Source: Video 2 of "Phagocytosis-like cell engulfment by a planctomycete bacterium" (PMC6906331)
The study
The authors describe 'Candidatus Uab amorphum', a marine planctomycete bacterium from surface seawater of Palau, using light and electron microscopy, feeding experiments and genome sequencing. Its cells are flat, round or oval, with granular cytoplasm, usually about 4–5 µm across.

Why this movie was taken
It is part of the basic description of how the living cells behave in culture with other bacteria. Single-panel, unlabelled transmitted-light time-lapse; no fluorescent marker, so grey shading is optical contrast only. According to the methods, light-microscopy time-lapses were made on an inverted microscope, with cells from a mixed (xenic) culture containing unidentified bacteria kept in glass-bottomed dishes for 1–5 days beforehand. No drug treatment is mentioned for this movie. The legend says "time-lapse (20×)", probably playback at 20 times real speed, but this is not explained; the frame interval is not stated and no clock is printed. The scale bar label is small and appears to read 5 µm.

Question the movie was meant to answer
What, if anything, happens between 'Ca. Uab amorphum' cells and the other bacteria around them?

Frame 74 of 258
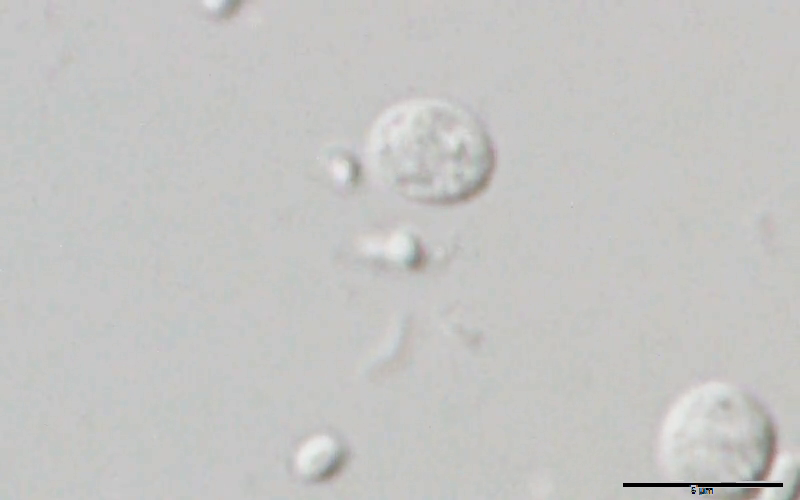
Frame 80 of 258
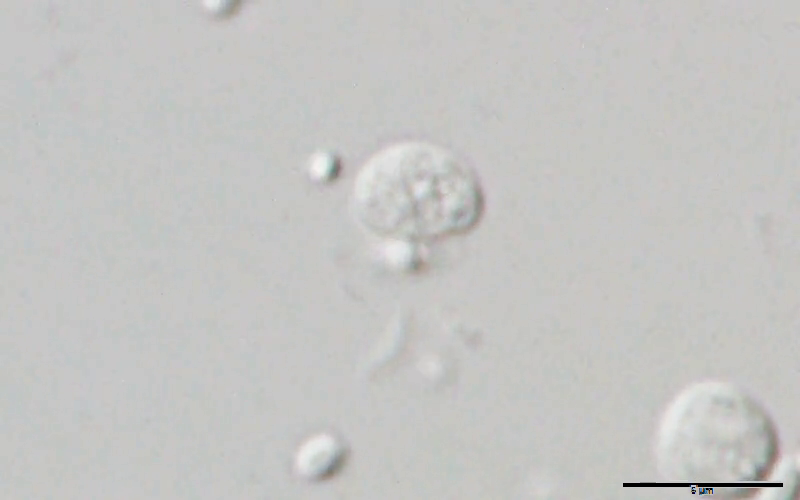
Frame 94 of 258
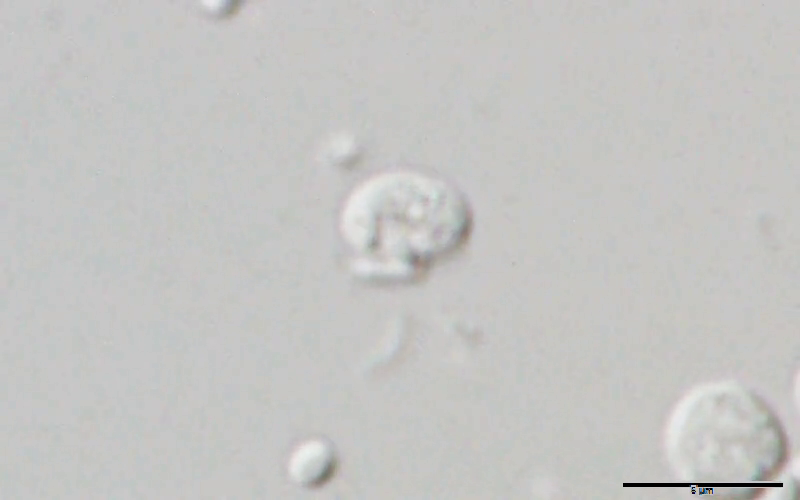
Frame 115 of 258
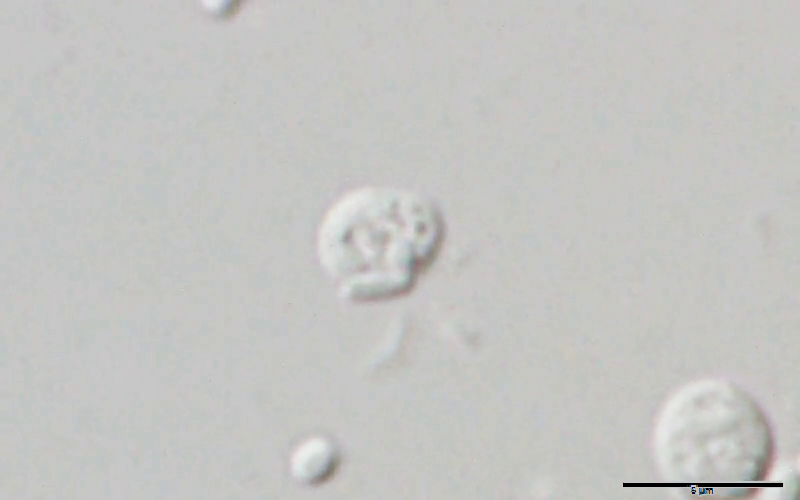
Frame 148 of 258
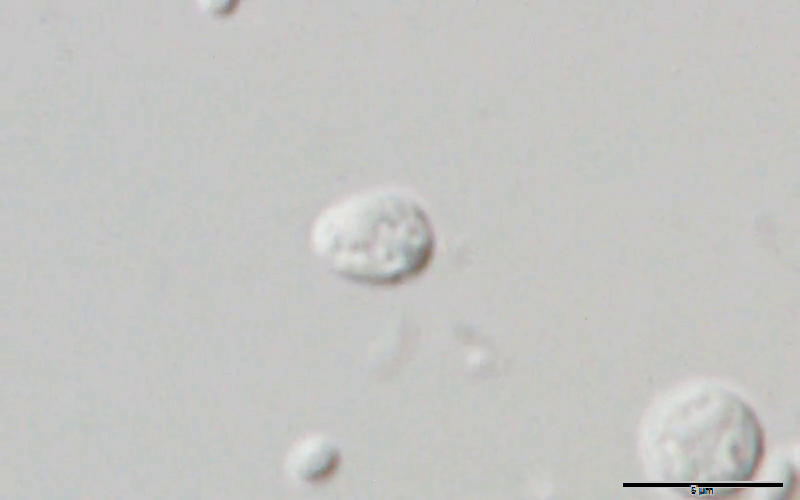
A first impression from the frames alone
A bacterium appears to fold its margin around another whole bacterium and take it in. Seen: the large cell meets the pair at about frame 80. The rod lies sharp along the indented margin at 94-118, the margin comes level with it at about 121-131, and at 133-144 the rod is a pale bar just inside a nearly closed contour. It is never seen leaving and is not on the glass after the cell withdraws. The bar also moves back with the margin, which argues against a rod stuck to the glass. Established: most bacteria have an envelope too stiff to enclose solid prey. Inference: phagocytosis-like uptake by a planctomycete. The weak points are the focus shift at 142-146 and the possibility that the rod lies under the cell.

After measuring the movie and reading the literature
A bacterium swallows another bacterium, as published
A large, flexible marine bacterium presses against a rod-shaped bacterium, folds its edge around it and appears to take it in, which is what the source paper reports in its title and made this movie to show.

What could not be tested comes first. The movie has no depth information, and the one edge test possible did not resolve a layer of cell outside the rod. The movie therefore shows envelopment in projection, in one cell and one event. Closed uptake is inferred from the paper's other data.

Most bacteria have an envelope too stiff to wrap around solid prey (established knowledge), so the first reader was right to stop here. A motile rod sits beside a small anchored body. The large cell reaches it at frames 78-83. By 91-118 the rod, about 2 µm long and 0.4 µm wide, lies side-on along an indented margin. The margin draws level with it at 120-131, and at 132-142 it is a bright bar inside a continuous contour. The rim beyond the bar darkens from -23 to -47 grey levels and its outermost end moves from 24 to 34 px, yet its half-depth position stays at 22 to 25 px. The bar and rim then retreat together, 0.16 µm before a focus jump at 142/143 and about 0.6 µm by frame 152, while static debris hardly shifts.

Two of the reader's arguments are weaker than they look. Most of the retreat follows the focus jump, when the bar is already faint. And 'never seen leaving' proves little, because a second motile rod disappears between frames 94 and 95 without a track. The internal bar at 249-258 looks like swallowed prey but cannot be tied to this rod.

Uptake is still much the likeliest reading. Electron micrographs in the paper show the surface folding in around prey, and prey inside membrane-bounded vacuoles; serial sections show a vacuole with no duct. Timed series show uptake of several kinds of prey. In Movie 4 one fluorescent rod can be followed from outside to inside a cell outline. The movie that should be negative, with yeast, showed none inside at low magnification.

None of this is new. The title, Results and movie legend all state it, and a second group saw it again in the same strain and in a relative. What is left is small: in this single event the rod goes in side-on and an anchored partner is left behind, although the later paper says every bacterium encountered on the surface seemed to be engulfed. One event cannot carry either point. The finding is confirmed, correctly interpreted and already published.

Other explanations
1. Rod lies under or on top of the cell, about 6%. For: one focal plane; no outside layer resolved. Against: rod is sharp in the margin's own plane, the margin bends around it, and both move together; EM of other cells shows real enclosure.
2. Rod escapes unseen around 142-155, about 3%. For: another motile rod vanishes between two frames. Against: a weak, broken bright bar is still at the margin after the focus jump.
3. Bar is a fold or DIC shading rather than prey, about 1%. Against: it is followed from the free rod at 75-76 to the bar at 94-118.
4. Pocket stays open through a duct: not excluded. The paper shows ducts on some vacuoles; this is a detail of the same process.

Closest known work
PMC6906331 (source, opened): same organism, same movie, same claim; nothing new left in the main finding.
PMC11481906 (opened): independent work on the same strain and 'Ca. Uabimicrobium helgolandensis'; same engulfment. It says the cells seemed to engulf every bacterium encountered on the surface; here one anchored body is left behind.
PMC11032199 (abstract only): calls it the only known prokaryote that engulfs other bacterial cells; genomics.
PMC5773223 (abstract only): small algae hold prey half outside; a eukaryote.

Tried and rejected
- First bar segmentation: failed in many frames at 102-128 and after 144. Its apparent 0.15-0.4 µm outside layer did not hold in the frame-by-frame re-tracking (half-depth 22 to 24 px), so it is withdrawn.
- A 1.2 µm joint retreat read from the kymograph: cut to 0.6 µm by frame 152, because the bar's identity is lost later.
- Whole-cell area: mask merges neighbours early and shrinks around the focus change.
- 'Never seen leaving' as proof: rejected, another rod vanishes at 94/95.
- Fall in green area in Movie 4 (12.3% to 0.01%) as digestion: bleaching and cell movement not separated.
- Linking the internal bar at 249-258 to this rod: not possible.

